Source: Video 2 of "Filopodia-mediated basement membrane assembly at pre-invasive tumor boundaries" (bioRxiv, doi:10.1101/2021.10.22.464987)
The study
The authors deplete MYO10, a protein known from earlier work to induce filopodia (thin, finger-like, actin-rich protrusions), in MCF10DCIS.com human breast cancer cells, and test what this does in culture and in mouse xenografts.

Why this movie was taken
It is part of the basic description of the depleted cells in culture. Left panel: shCTRL, cells with a non-targeting control shRNA. Right panel: shMYO10, cells with shRNA against MYO10. Each line is a pool of four single-cell clones. The cells carry lifeact-mRFP, which labels filamentous actin; the dark-red to pale-yellow colours appear to be an intensity scale, paler being brighter. Cells were plated in an insert, the insert was removed, a fibrillar collagen gel was cast, and they were left to migrate for 1 day before filming. Spinning-disk confocal, 100x objective, one image every 3 min; printed clock (read as h:min) 00:00 to 08:03. Scale bar 25 µm.

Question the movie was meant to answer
What protrusions do cells at the moving front make, and how do they move, with and without MYO10?

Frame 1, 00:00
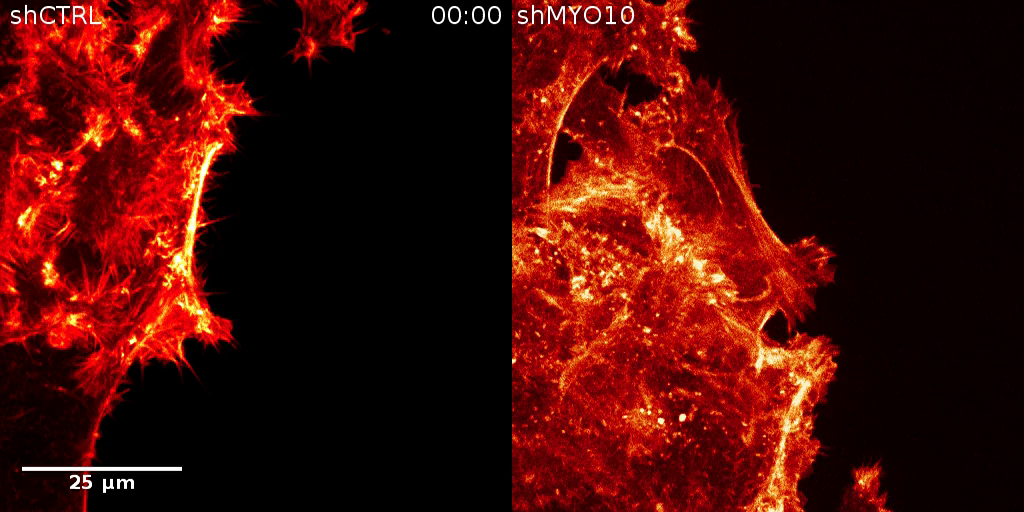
These breast cancer cells move as a sheet, with front cells facing free space under a collagen gel and followers joined behind them. Actin does the mechanical work. Branched networks push out flat lamellipodia, parallel bundles push out filopodia, and contractile bundles with myosin-II pull on adhesions and neighbours. In other cells, MYO10 walks to filopodial tips, promotes filopodia formation and helps activate, rather than transport, the integrins there [PMC8456781]. Depleting it asks which protrusions the front can still build, and whether they move differently.

At the start, the control front already bristles with fine, actin-rich spikes, probably filopodia, reaching into the cell-free space. Similar spikes fan over neighbouring cells inside the sheet. A strong actin cable spans a concave stretch of edge between two spiky, protruding corners, which suggests tension held between anchored points, though lifeact cannot show force or myosin.

The MYO10-depleted front also carries long, curved bundles, so contractile-looking actin architecture persists. Its free edge has longer smooth stretches, with short, blunt tufts and a few small spikes; gaps open between some cells. Fewer long filopodia fits MYO10 loss, but one frame cannot separate this from local variation. Lifeact here is at least as bright as in the control, so faint signal alone does not explain the missing spikes, although the two panels are scaled differently. Speed and persistence remain unknown.

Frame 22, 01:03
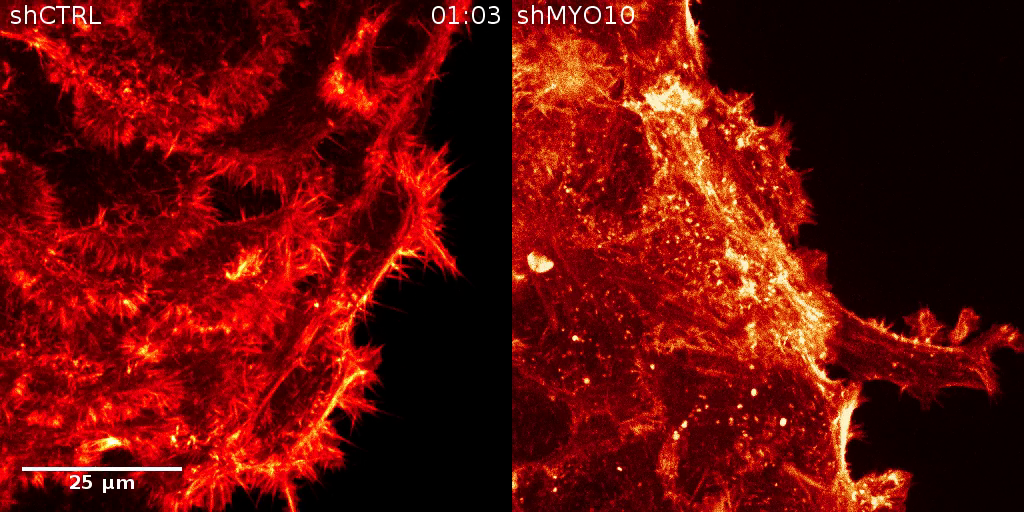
The control front advances as a broad unit, roughly 30 µm in an hour, while staying fringed with actin-rich spikes. The spikes, often webbed at their bases, form most of the moving border, and little broad, flat lamellipodium shows between them. Bundled-actin protrusion may thus carry much of the advance, though these images cannot separate pushing from pulling. The bright edge cables break up and reform between new spiky corners, so this anchoring is temporary. Behind the front, followers also carry fringed edges that overlap their neighbours and travel with it, partly sliding along the edge, which suggests that they crawl actively rather than being merely towed.

The MYO10-depleted front moves less evenly: most of its edge gains only about 5–10 µm, but one site extends a broad process of about 30 µm, tipped with flat, blunt lobes and short spikes. The lobes look more like small lamellipodia or ruffles than filopodia. Thus these cells can still protrude far; what looks altered is protrusion shape and coordination along the edge. Another process, entering from outside the field, withdraws by 00:42. Inside, a round actin patch flares at 00:36, shrinks and is gone by 00:51, perhaps a closing circular ruffle. The early gaps near the top of the sheet close, arguing against lasting loss of contact there. One field per line cannot establish a speed difference.

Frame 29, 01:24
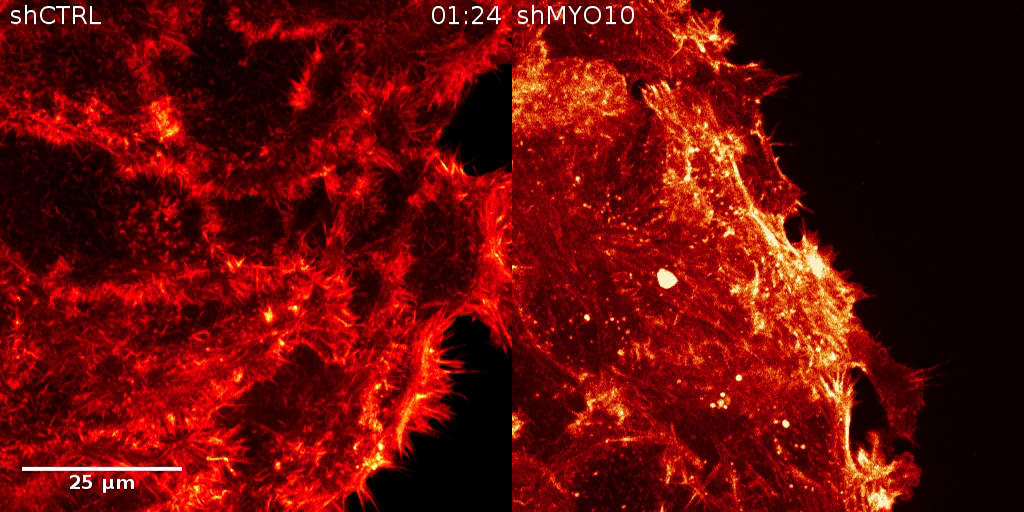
The control front keeps advancing at a similar pace, about 12 µm in 21 minutes, and its leading cell carries its spiky edge out of the field. The recess beside that cell partly fills by 01:12, then opens again farther forward, still lined by a bundled-actin arc. The arc and spikes are therefore being rebuilt as the cells advance, probably by actin assembly at the edge coupled to contraction behind it.

The MYO10-depleted cells lose much of their one long protrusion. Its lobes disappear and its tip withdraws about 14 µm, while the edge near its base creeps forward about 5 µm. Adhesion that is too weak against contraction could explain this, as could ordinary protrusion turnover. The fine spikes at the withdrawing tip may be retraction fibres rather than new filopodia. Elsewhere, the upper edge sends out spiky processes, so protrusion continues, and the strong cable below persists. The earlier long reach was real but short-lived; one such event cannot show that MYO10 loss destabilizes protrusions.

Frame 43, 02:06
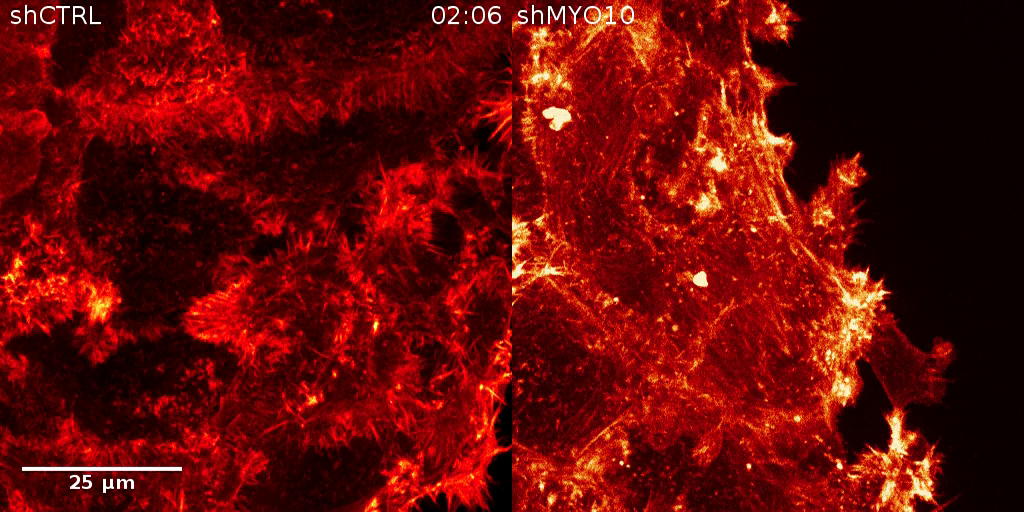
The control sheet keeps advancing: its front closes most of the remaining free space and largely leaves the field, so front-edge behaviour is now harder to judge. The followers also slide together along the former front: much of the sheet behind it shifts about 14–23 µm sideways in these 42 minutes, with little net forward movement. One bright, spiky follower edge travels about 28 µm the same way and 11 µm rearward, so roughly half of its sideways movement is carried by the flowing sheet, and the rest probably by its own spreading along or over neighbours. Shared drift of the specimen may add to the flow, but the regions move unequally, as crawling cells would. The actin-poor areas it crosses still contain fine puncta, so they are probably cell regions rather than holes.

The MYO10-depleted sheet shows no such sideways flow, and its front advances only about 3–5 µm at most sites. Its long process regrows about 11 µm between 01:39 and 01:51, again with a blunt, lobed tip, then partly withdraws. The earlier retraction was therefore one phase of a cycle, not the end of that process. Beside it, a second lobed process emerges around 01:45 ahead of a persistent edge cable and is still extended at 02:06. Protrusion can evidently start here; local adhesion and contraction may limit how far the sheet follows.

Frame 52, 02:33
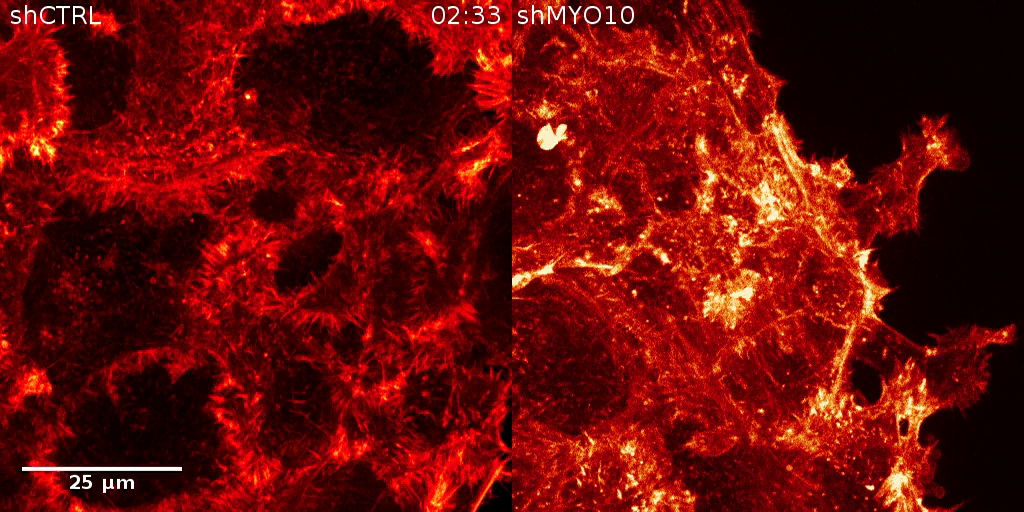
The control followers keep crawling and rejoining after the front has left the field. One cell pushes its spiky edge about 10 µm over an actin-poor neighbour, probably by actin assembly. Beside that neighbour, a gap opens by about 02:18, with fine spikes reaching into it, and is largely closed by 02:33. Those spikes could be filopodia re-establishing contact or retraction fibres left as the cells parted.

The MYO10-depleted cells now hold two protrusions out. The upper one lengthens about 16 µm, mostly in the first 12 minutes, and its stalk narrows behind a lobed tip. The older one gains about 9 µm net and ends in a thin point. Its base also comes together with the cell below, enclosing a small space. The edge between the protrusions, lined by bundled actin, barely advances, so reach still outpaces the sheet, perhaps because contraction holds that edge back. Behind it, dense actin patches shift and consolidate over minutes, so MYO10 loss has not immobilized the interior.

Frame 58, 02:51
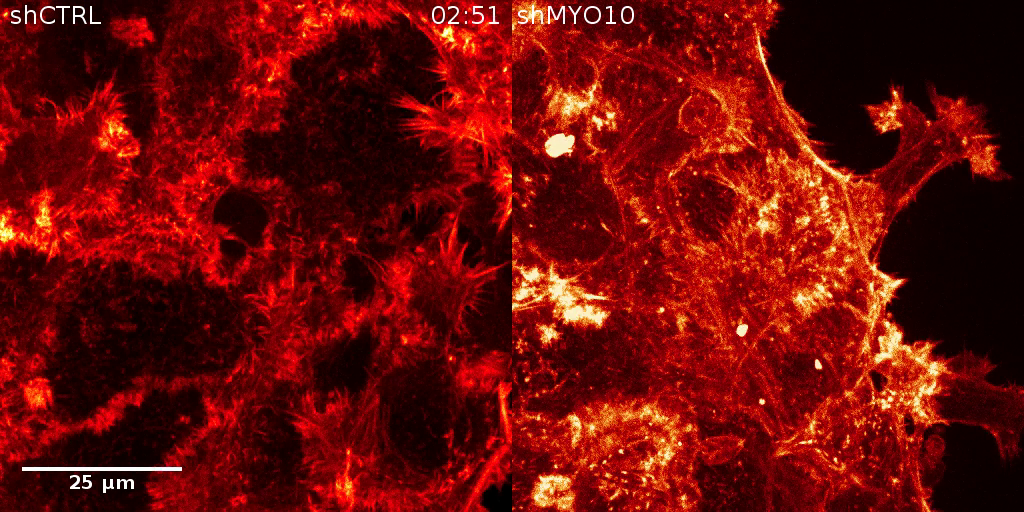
The control followers keep crawling beneath and over one another. One advances its spiky edge about 10 µm toward the front, while its trailing upper border pulls into a smooth arc with bent spikes, which are probably retraction fibres. Other cells fan long, straight spikes over actin-poor neighbours. By 02:48 a dark area appears ahead of the advancing cell, reaching about 8 µm by 02:51, with a rounded rim and a thin strand across it. At 02:51 it still carries faint lifeact signal, unlike the empty gap that opened and closed before 02:33, so it is probably an actin-poor part of a cell, ringed by neighbours or lifted from the focal plane, rather than a place where cells have parted.

The MYO10-depleted cells keep both protrusions out but change their direction. The upper one splits its tip into two spiky lobes by 02:48, as if two actin-assembly sites compete. The older one bends, then reaches the field border, so its length is no longer measurable. The space at its base nearly closes. Above them, small spiky processes are absorbed into a smooth concave cable that barely advances, consistent with contraction restraining it. Inside the sheet, feathery actin arrays spread, so fine actin projections are not abolished.

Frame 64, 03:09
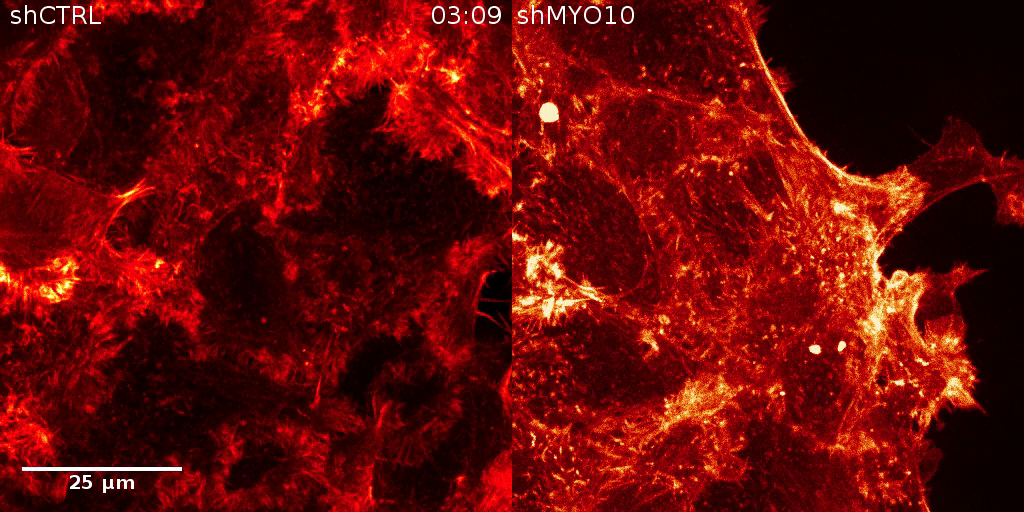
The control followers keep crawling over their neighbours. One spiky edge advances steadily, about 10 µm in 18 minutes, across an actin-poor cell region, probably by actin assembly. Above it, another cell's fringed border becomes a smooth arc ending in a bundled tip, suggesting local contraction between adhesions. The rounded actin-poor area noted at 02:51 widens until about 02:57, then regains faint actin and puncta, as expected if it was covered by cell throughout. By contrast, a truly dark gap crossed by strands opens near the former front by 03:03, so cells there do part while staying tethered.

The MYO10-depleted protrusions diverge. The upper one loses one of its two lobes by about 03:00, while the other bends outward and reaches the field border, so one site of growth outlasts its rival. The older protrusion withdraws at least 8 µm, and a short pointed process emerges beside it. Shrinkage and renewed outgrowth thus coexist locally. The concave cable above them hardly moves, so protrusive activity still fails to carry that edge forward.

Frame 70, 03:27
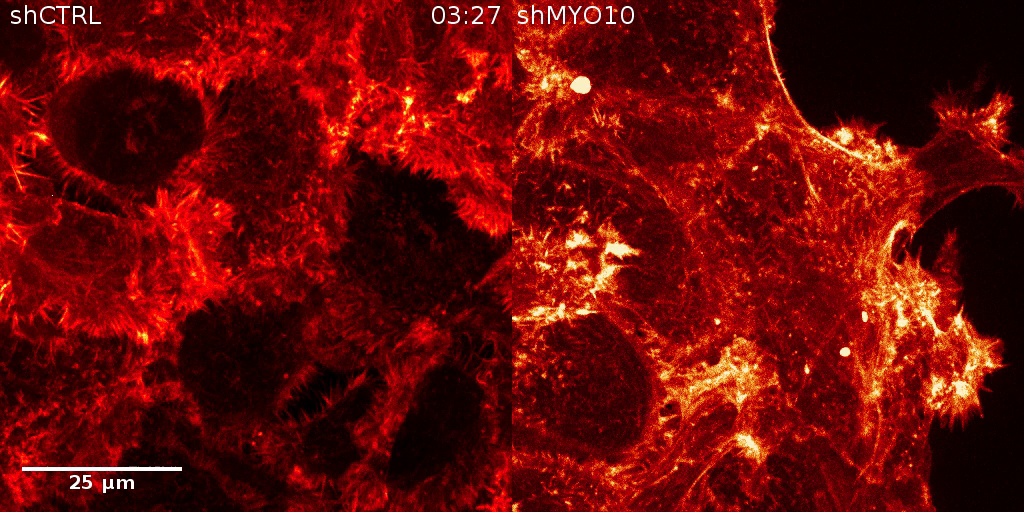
The control followers reshape while crawling. The concave arc noted at 03:09 fills with a spiky edge by 03:15, and that edge then advances about 6 µm, so the contracted-looking state quickly gave way to actin-driven spreading. Above it, an actin-poor region becomes a sharply bounded oval about 24 µm across, ringed by radial spikes. By 03:21, a slit crossed by strands separates it from the cell below. A cell rounding up and leaving retraction fibres, perhaps for division, could explain this, as could neighbours spreading around it; without a nuclear marker I cannot tell.

The MYO10-depleted sheet forms a similar rounded, actin-poor area inside, so this is not unique to controls. Its concave cable puts out a small spiky lobe at 03:18–03:24, which flattens by 03:27 while the cable persists: this edge can protrude, but not yet lastingly. The upper protrusion reforms a spiky tip, and the older one broadens and regains about 3–4 µm. Short spikes clearly still form with MYO10 depleted.

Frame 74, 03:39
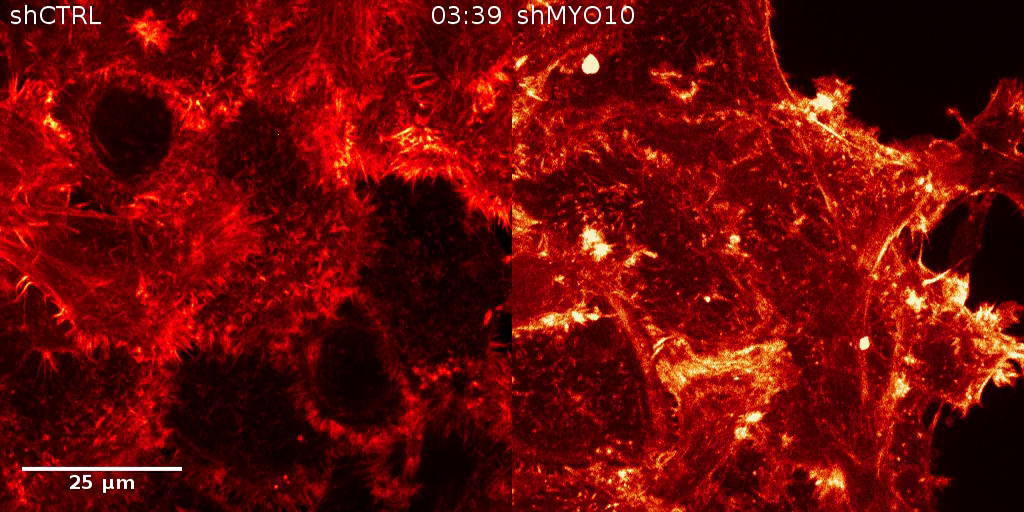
The control followers close one actin-poor area while another opens close by. The oval shrinks steadily from about 24 to 13 µm across as fringed actin closes in from its sides, and the stranded slit below it narrows. Neighbours spreading beneath a lifted cell, or that cell rounding further, could explain this. Closer to the front, an actin ring appears by 03:33 around a space about 5 µm wide, which widens to roughly 13 by 18 µm. Such fast opening suggests a contractile rim or actin disassembly. Both rounded areas keep a faint signal above that of truly empty gaps, so they are probably cell lifting from the focal plane or losing basal actin, not holes through the sheet.

The MYO10-depleted edge finally moves where the concave cable held: spiky lobes reappear by 03:30, and by 03:39 that stretch lies about 4–5 µm ahead, with its bundle straightened. The cable therefore restrains this edge only temporarily. The short pointed process lengthens about 8 µm and appears to reach the upper protrusion's stalk, enclosing a space. The older protrusion regrows to the field border with distinct splayed spikes.

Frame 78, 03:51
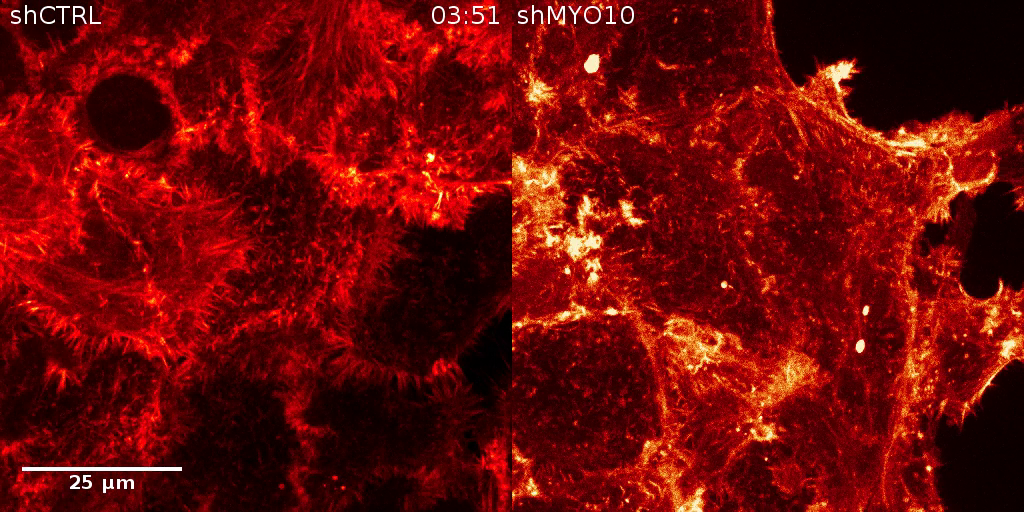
The control followers close one space and reopen another. The ring near the former front loses its sharp rim by 03:42, and a fan of spikes then sweeps across it, leaving almost no trace by 03:51, so a neighbour probably spread over or under it. Above, another spiky edge advances about 6 µm, while a gap opens at the field border by 03:51. Its signal falls to that of cell-free space, so here cells really part. The oval narrows to about 8 µm by 03:45, becomes lobed, then regains about 13 µm with a smooth, round rim, still with faint signal inside. Competing spreading and rim contraction could explain the reversal, as could a cell shifting through the optical plane.

The MYO10-depleted edge bends back into a concave, bundled arc as one lobe extends into a spiky point several micrometres long, so the earlier straightening was brief. The older protrusion trades lobes on its upper side for a smooth arc, and a long actin bundle aligns across its base. Contraction could thus be reshaping protrusions without stopping local outgrowth.

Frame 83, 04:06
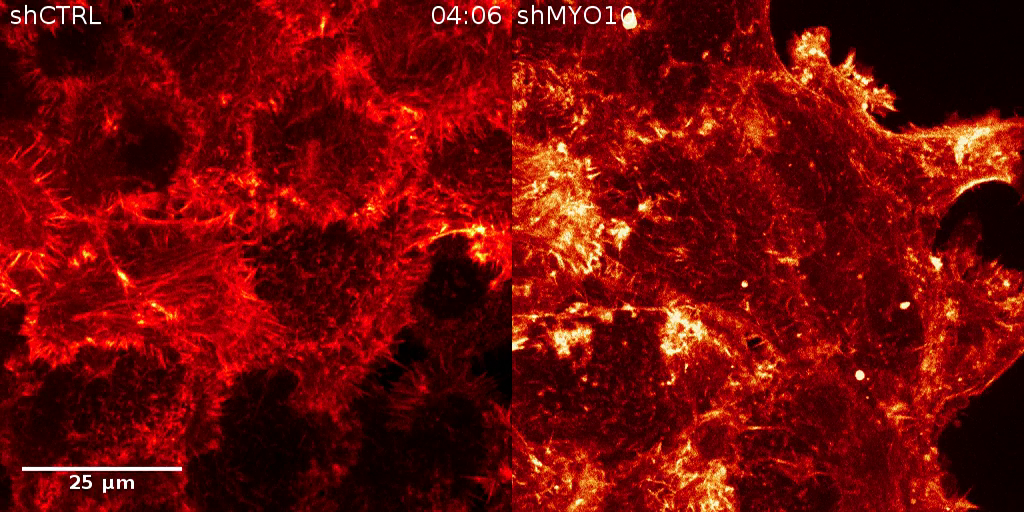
The control followers convert another actin-poor region into a tightening ring. Next to the dark gap at the field border, a puncta-containing cell region gains a smooth rim with outward spikes by 03:57, then narrows from about 18 to 11 µm as broad actin bands close around it and a bright bundle arcs over its top. Neighbours spreading over or under it, or contraction of its own rim, could explain this. The earlier oval loses its sharp rim at 03:54 and refills with faint actin, so these rings are short-lived, which weakens the idea of division.

The MYO10-depleted concave edge becomes more productive: from about 04:00, its single spiky lobe is joined by others, lining the upper half of the arc several micrometres ahead of the bundle. Protrusion is now spreading sideways along this edge instead of failing at one site. Below, small lobes between the protrusions give way to a smooth arc, while the older protrusion replaces its own smooth arc with splayed spikes. Protrusive and contracted-looking edges thus still interchange within minutes.

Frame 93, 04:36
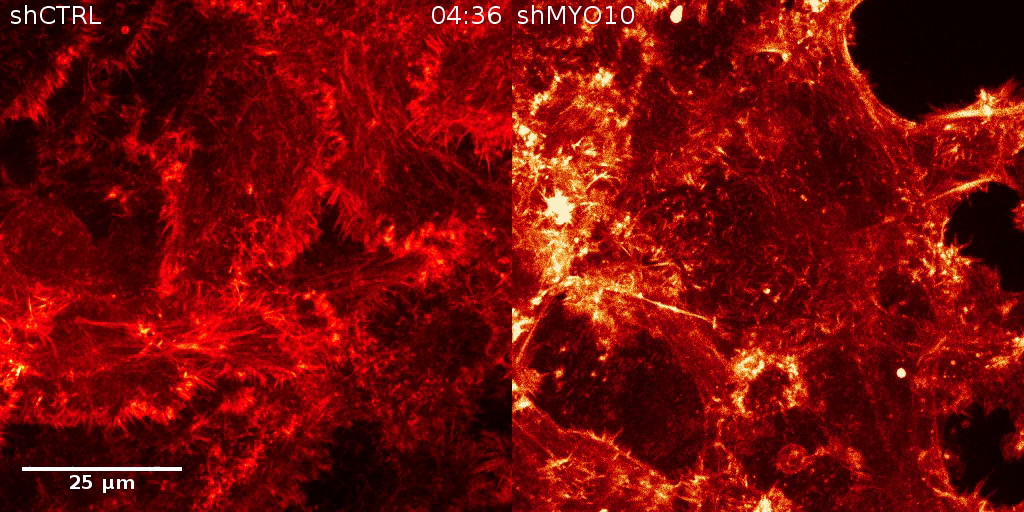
The control followers close the ring reported at 04:06: it narrows from about 11 to 6 µm by 04:15, then fills with fringed actin by 04:21. Spreading over or under it, or contraction of its rim, still fits. Nearby, a cell with actin bundles running along its length moves its spiky edge about 9 µm toward the former front. Above it, two fringed edges settle by 04:27 around a dark wedge, which still gapes at 04:36. The whole visible sheet meanwhile slides about 7–13 µm along the former front, so neighbours exchange edges while being carried together; such even motion could include some drift of the specimen.

The MYO10-depleted sheet, which does not slide in this way, now turns protrusion into advance. The spiky lobes on its concave edge persist to about 04:15, then shrink. By 04:36 a smooth, bundled arc lies near their former tips, roughly 7–12 µm ahead of the old arc, while its lower corner barely moves. Protrusion followed by consolidation, probably through new adhesion and contraction, would explain this. My earlier picture of outgrowth failing to carry this edge was therefore too strong. Inside, a rounded, actin-poor area about 30 µm wide keeps an actin-rich rim from 04:12 onward.

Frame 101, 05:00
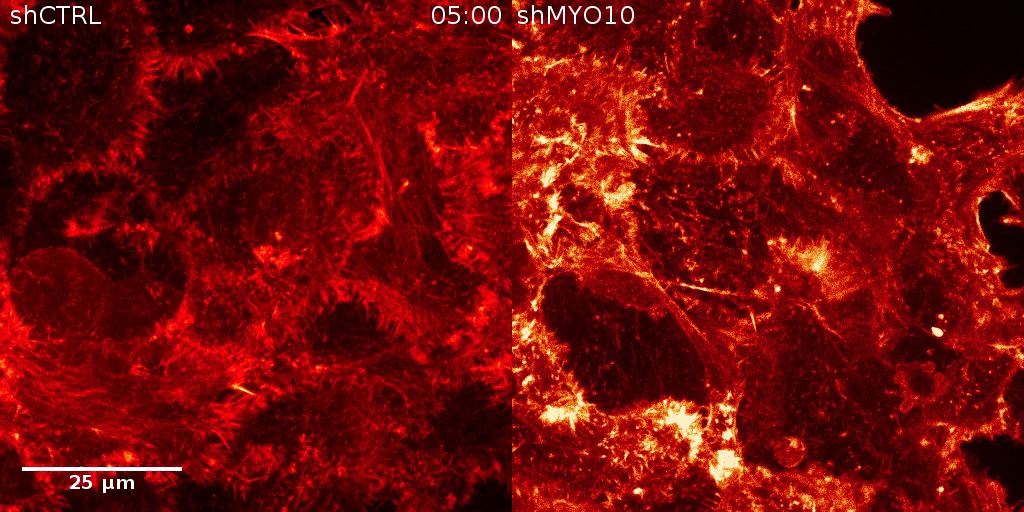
The control followers keep redistributing actin without losing their spiky fringes. By 04:51, an actin-poor oval behind the central cells acquires a smooth outline with radial spikes; at 05:00 a fringed border separates it from another such region. Spreading neighbours or a cell shifting through the optical plane could produce this. The wedge reported at 04:36 largely closes by 04:48 while a dark area appears below it, so that wedge was slow to close rather than lasting.

The MYO10-depleted cells narrow the space between their two protrusions: spiky lobes line its inner edge, which advances about 5 µm. The concave edge above barely moves, so its earlier advance has paused. Inside, a ring-like actin array opens into a dense patch that travels roughly 20 µm across the sheet, probably as a ruffling edge or successive actin assembly. A fringed border meanwhile encroaches several micrometres on the rounded area, whose opposite rim gathers into long bundles. Interior actin therefore remains highly dynamic despite MYO10 depletion.

